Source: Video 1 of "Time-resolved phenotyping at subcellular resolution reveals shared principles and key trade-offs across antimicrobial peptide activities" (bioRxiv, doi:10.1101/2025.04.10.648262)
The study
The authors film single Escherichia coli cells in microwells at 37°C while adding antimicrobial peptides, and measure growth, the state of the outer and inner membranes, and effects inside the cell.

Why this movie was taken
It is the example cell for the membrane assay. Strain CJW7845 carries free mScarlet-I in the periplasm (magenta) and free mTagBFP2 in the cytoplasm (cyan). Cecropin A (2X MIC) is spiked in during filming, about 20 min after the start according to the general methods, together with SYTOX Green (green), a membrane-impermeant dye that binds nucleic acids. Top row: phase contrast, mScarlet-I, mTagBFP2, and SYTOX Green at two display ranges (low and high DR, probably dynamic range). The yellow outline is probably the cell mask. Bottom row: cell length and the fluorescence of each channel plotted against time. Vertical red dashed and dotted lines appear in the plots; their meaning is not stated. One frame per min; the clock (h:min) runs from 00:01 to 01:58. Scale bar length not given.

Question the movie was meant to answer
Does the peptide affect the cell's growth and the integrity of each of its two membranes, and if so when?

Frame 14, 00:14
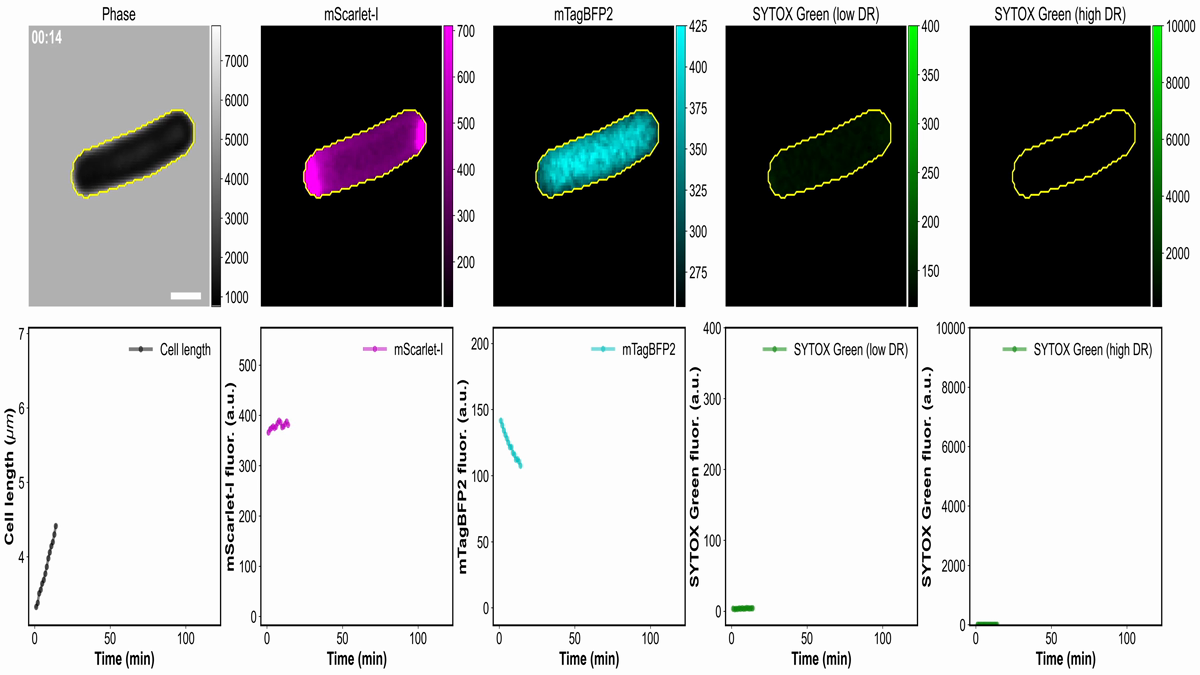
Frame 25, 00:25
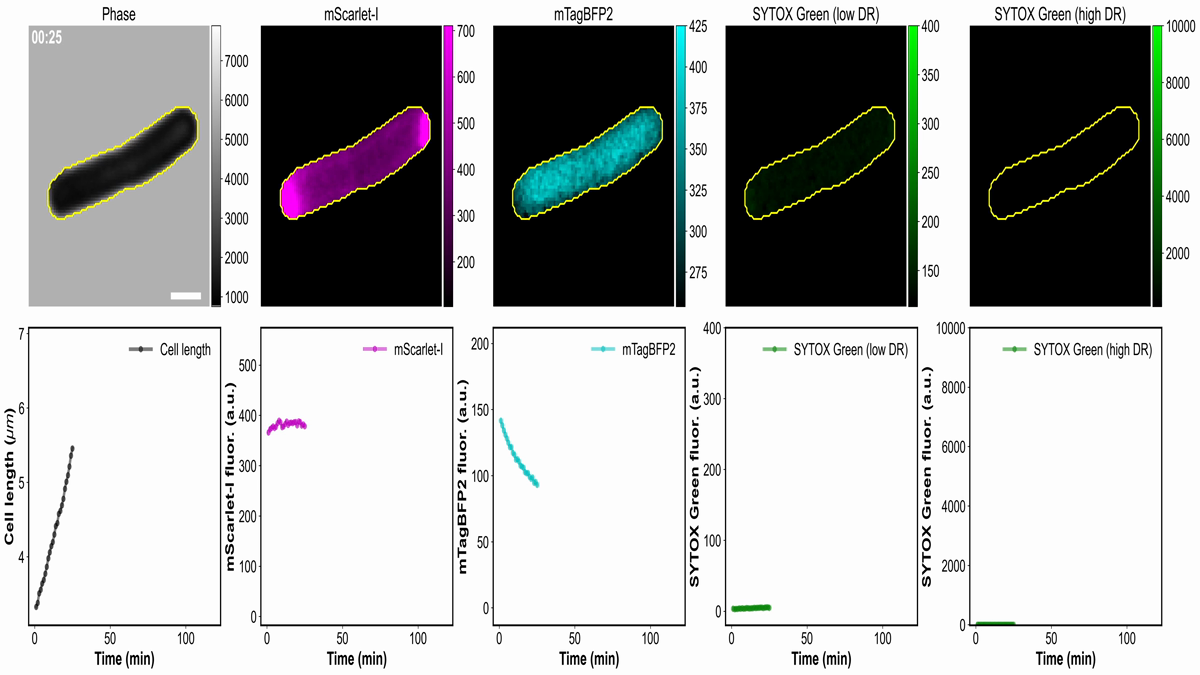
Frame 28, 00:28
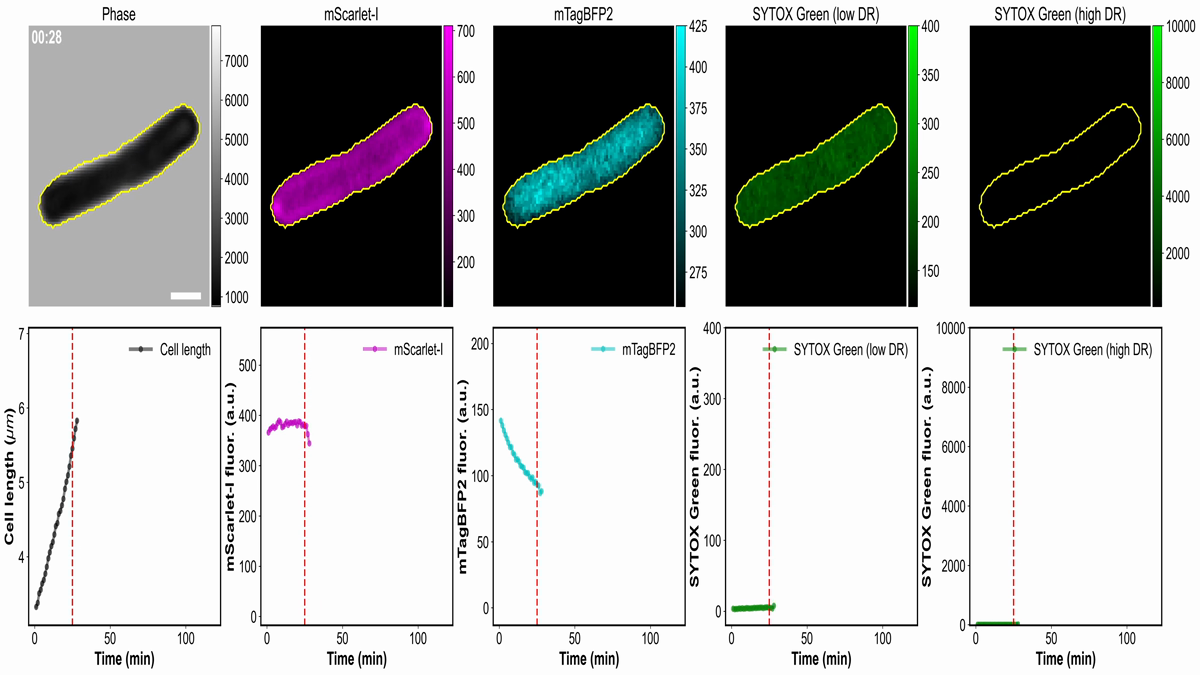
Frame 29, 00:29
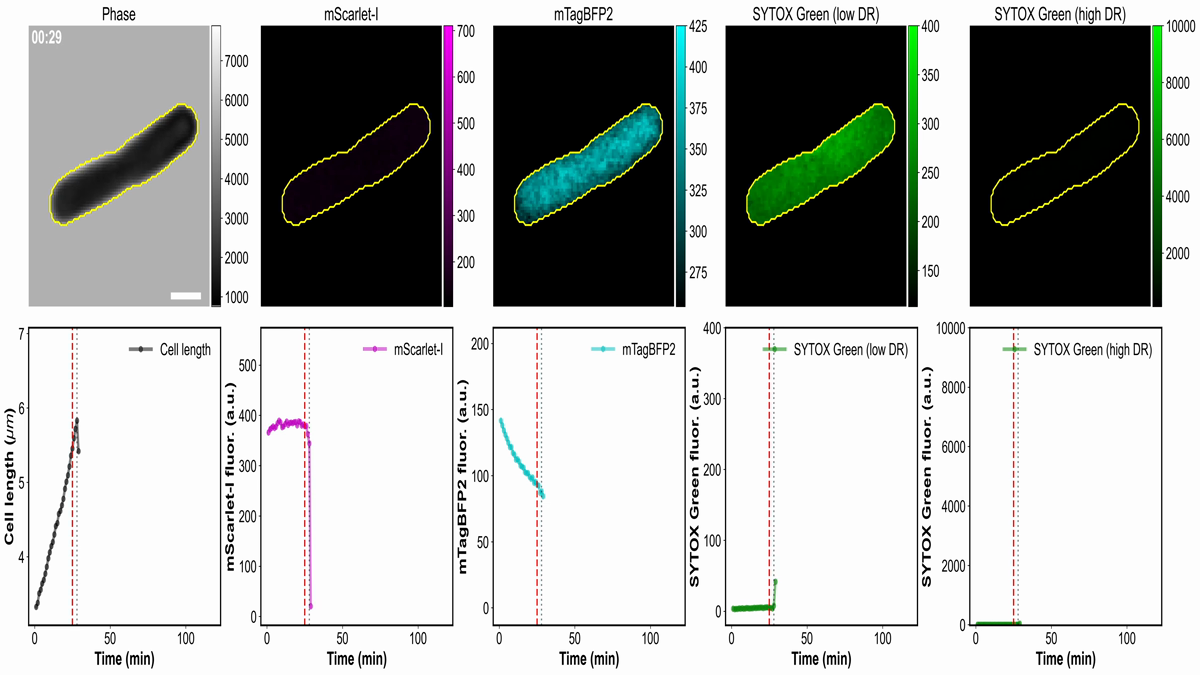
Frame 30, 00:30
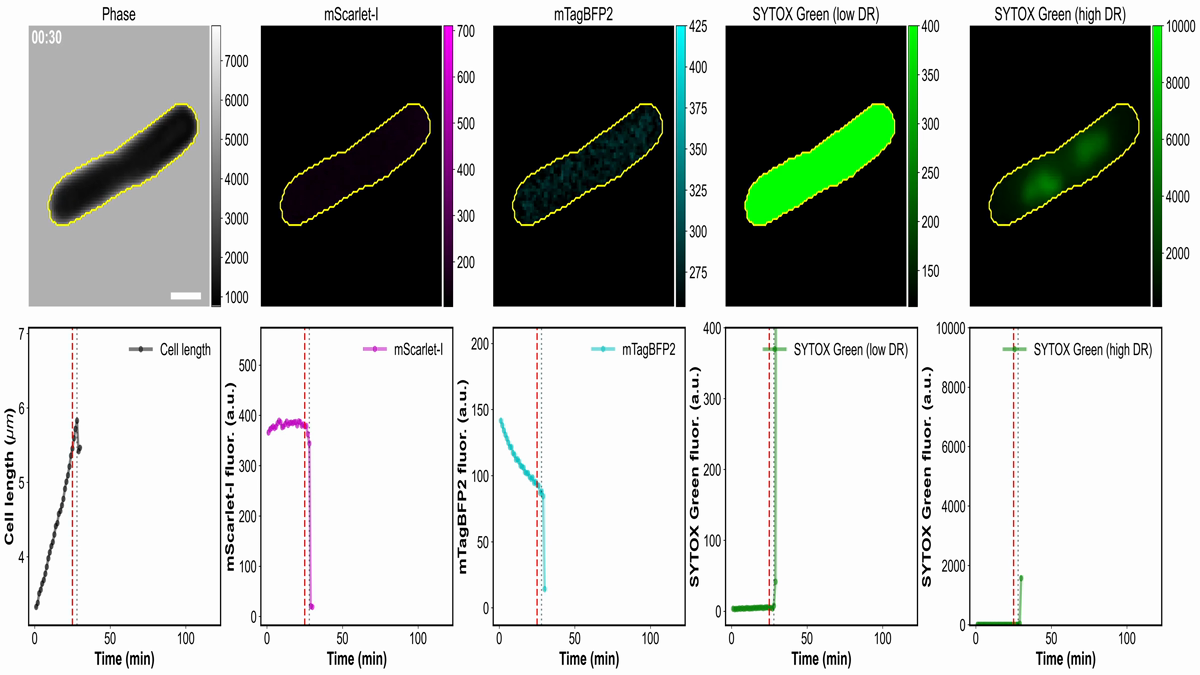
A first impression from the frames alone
Periplasmic mScarlet-I leaves the polar caps and spreads around the cell about a minute before it escapes. Frames: the caps persist through frame 27. By frame 28 mScarlet-I is almost even around the cell, with the sides brighter and the plotted signal only about 10% lower. By frame 29 it is near its floor. A two-state picture of sealed then leaky membrane has no place for this intermediate. Inference: the outer membrane or its links to the wall may loosen first and widen the lateral periplasm, or the polar pockets may collapse as the cytoplasm re-expands into them. The polar fade of mTagBFP2 does not detectably change, which weakly favours the first. A third option is that peptide on the inner membrane or wall frees protein that had been confined at the poles. The step could be an early sign of peptide action that precedes leakage.

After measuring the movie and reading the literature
Polar protein pockets empty sideways before one cell leaks
In the one cecropin A-treated E. coli cell filmed, a protein held in pockets at the two ends spread along the cell's sides, apparently still inside the envelope, within the minute before it escaped.

E. coli strain CJW7845 keeps soluble mScarlet-I in the periplasm, much of it at the poles, which the authors attribute to a larger polar periplasm. The question is what that store does when cecropin A arrives. Only one cell and one intermediate frame are available, with no vehicle movie, faster imaging or mobility test; the cause is therefore untested.

The step itself is real in this cell (1 of 1). In all 18 frames from 10 to 27 the caps are 1.7-2.1 times mid-cell; at frame 28 the ratio is 1.14. Mid-cell signal rises 47% while both caps fall, and the plotted mean drops only about 10%. By frame 29 the protein is gone. The unclipped kymograph and difference plot show the same event. A small optical change occurs at frame 27, but the caps persist through it.

Most of the protein probably stays in the periplasm. The edge remains brighter than the core (1.09), whereas true entry into the cytoplasm in the Indo cell gives about 0.7. Against this, 1.09 is below the 1.12-1.19 seen before, and the signal gained is edge-weighted only against frame 27 (1.17), not frame 26 (1.01, interval 0.90-1.12). A minor early leak into the cytoplasm is not excluded.

At frame 28 the cell is still at its longest, cytoplasmic mTagBFP2 is retained, and SYTOX shows a weak, even rise. Shock from the addition is unlikely: peptide is diluted in medium and caps survive two frames after the addition line.

The abrupt step was not seen in the one other informative movie. In that Indo cell the upper cap dims from about 220 to 176 while mid-cell rises from 42 to 74, then refills before the inner membrane opens. Four of four published class II example cells, one per peptide, show a slow fall in the peri-cyto difference around growth arrest that stays positive and recovers. Their slower course may have another cause.

My favoured, untested mechanism is early outer-membrane leakage of small molecules or loosening that removes the polar excess of periplasm (about 40%). A turgor change tied to growth inhibition is a serious rival (about 30%). The first reader's use of mTagBFP2 to favour a widened lateral periplasm is too strong.

The paper plots the intermediate in Fig. 2D and 2F but describes only disappearance. The nearest paper I opened reports periplasmic GFP loss with LL-37 without this step in the passages read. Cecropin A leakage starting at division poles is known here only through a citation, so novelty is provisional.

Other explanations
1. Turgor or cytoplasm-volume change linked to growth inhibition (about 30%). For: in 4 of 4 published example cells of class II peptides (PR-39, Bac7, Tur1A, DJK-5; one cell each) the peri-cyto difference falls around growth arrest, stays positive and recovers. In an example cecropin A cell the authors place start of growth inhibition and arrest within a minute or two, so timing here cannot separate the two. Against: those falls take about 10-20 min and this cell is still at its longest at frame 28.
2. Partial entry through the inner membrane as a main contributor (about 15%). For: lowered edge/core; TM1's difference passes through zero for one frame. Against: edge/core 1.09 versus about 0.7 for true entry.
3. Addition shock or mixing (about 3%): peptide is diluted in fresh medium; caps survive frames 26-27; the Indo cell keeps its caps for many minutes after addition. No vehicle movie.
4. Focus or clipping (about 2%): unclipped Fig. 2D and 2F show the same step.
5. Loss from the poles only, or lingering outside: does not explain the lateral gain.
6. Release from binding at the poles: not excluded; no mobility data.

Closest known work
PMC5509375 (nearest opened; passages read): LL-37 on E. coli with free periplasmic GFP, 12-s cycles. Same: halo loss with shrinkage, then SYTOX entry. Differs: GFP loss takes 2-3 min; no cap-to-side step in the passages read. Left as new: lateral spread of polar protein just before its loss, in one cecropin A cell.
PMC12852941 (passages read): cites Rangarajan et al. 2013, cecropin A making periplasmic GFP leak first from division poles. That 2013 paper was not found in the open collection, so it is unread and could already show this.
PMC4570785 (abstract only): hBD-2, severe plasmolysis and periplasmic enzyme release.
PMC7156740 (abstract only): Lpp sets periplasmic width.
PMC3366950 (passages read): polar periplasmic granules; different material.
PMC3093862: tried, not in the open collection.

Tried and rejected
Gross defocus, clipping, osmotic spike and wholesale cytoplasmic entry were tested and are unlikely. The first version of the compartment test used frame 27 alone as reference; with frame 26 it is weaker, so I lowered that claim. An early masking script failed, and masks failed on Video 2 frames; the corrected run is a check, whose positive control gives about 0.7. Cap amounts cannot be summed because of clipping. Polar mTagBFP2 shows no change, but noise and blur would hide a small shift, so it does not decide between mechanisms.

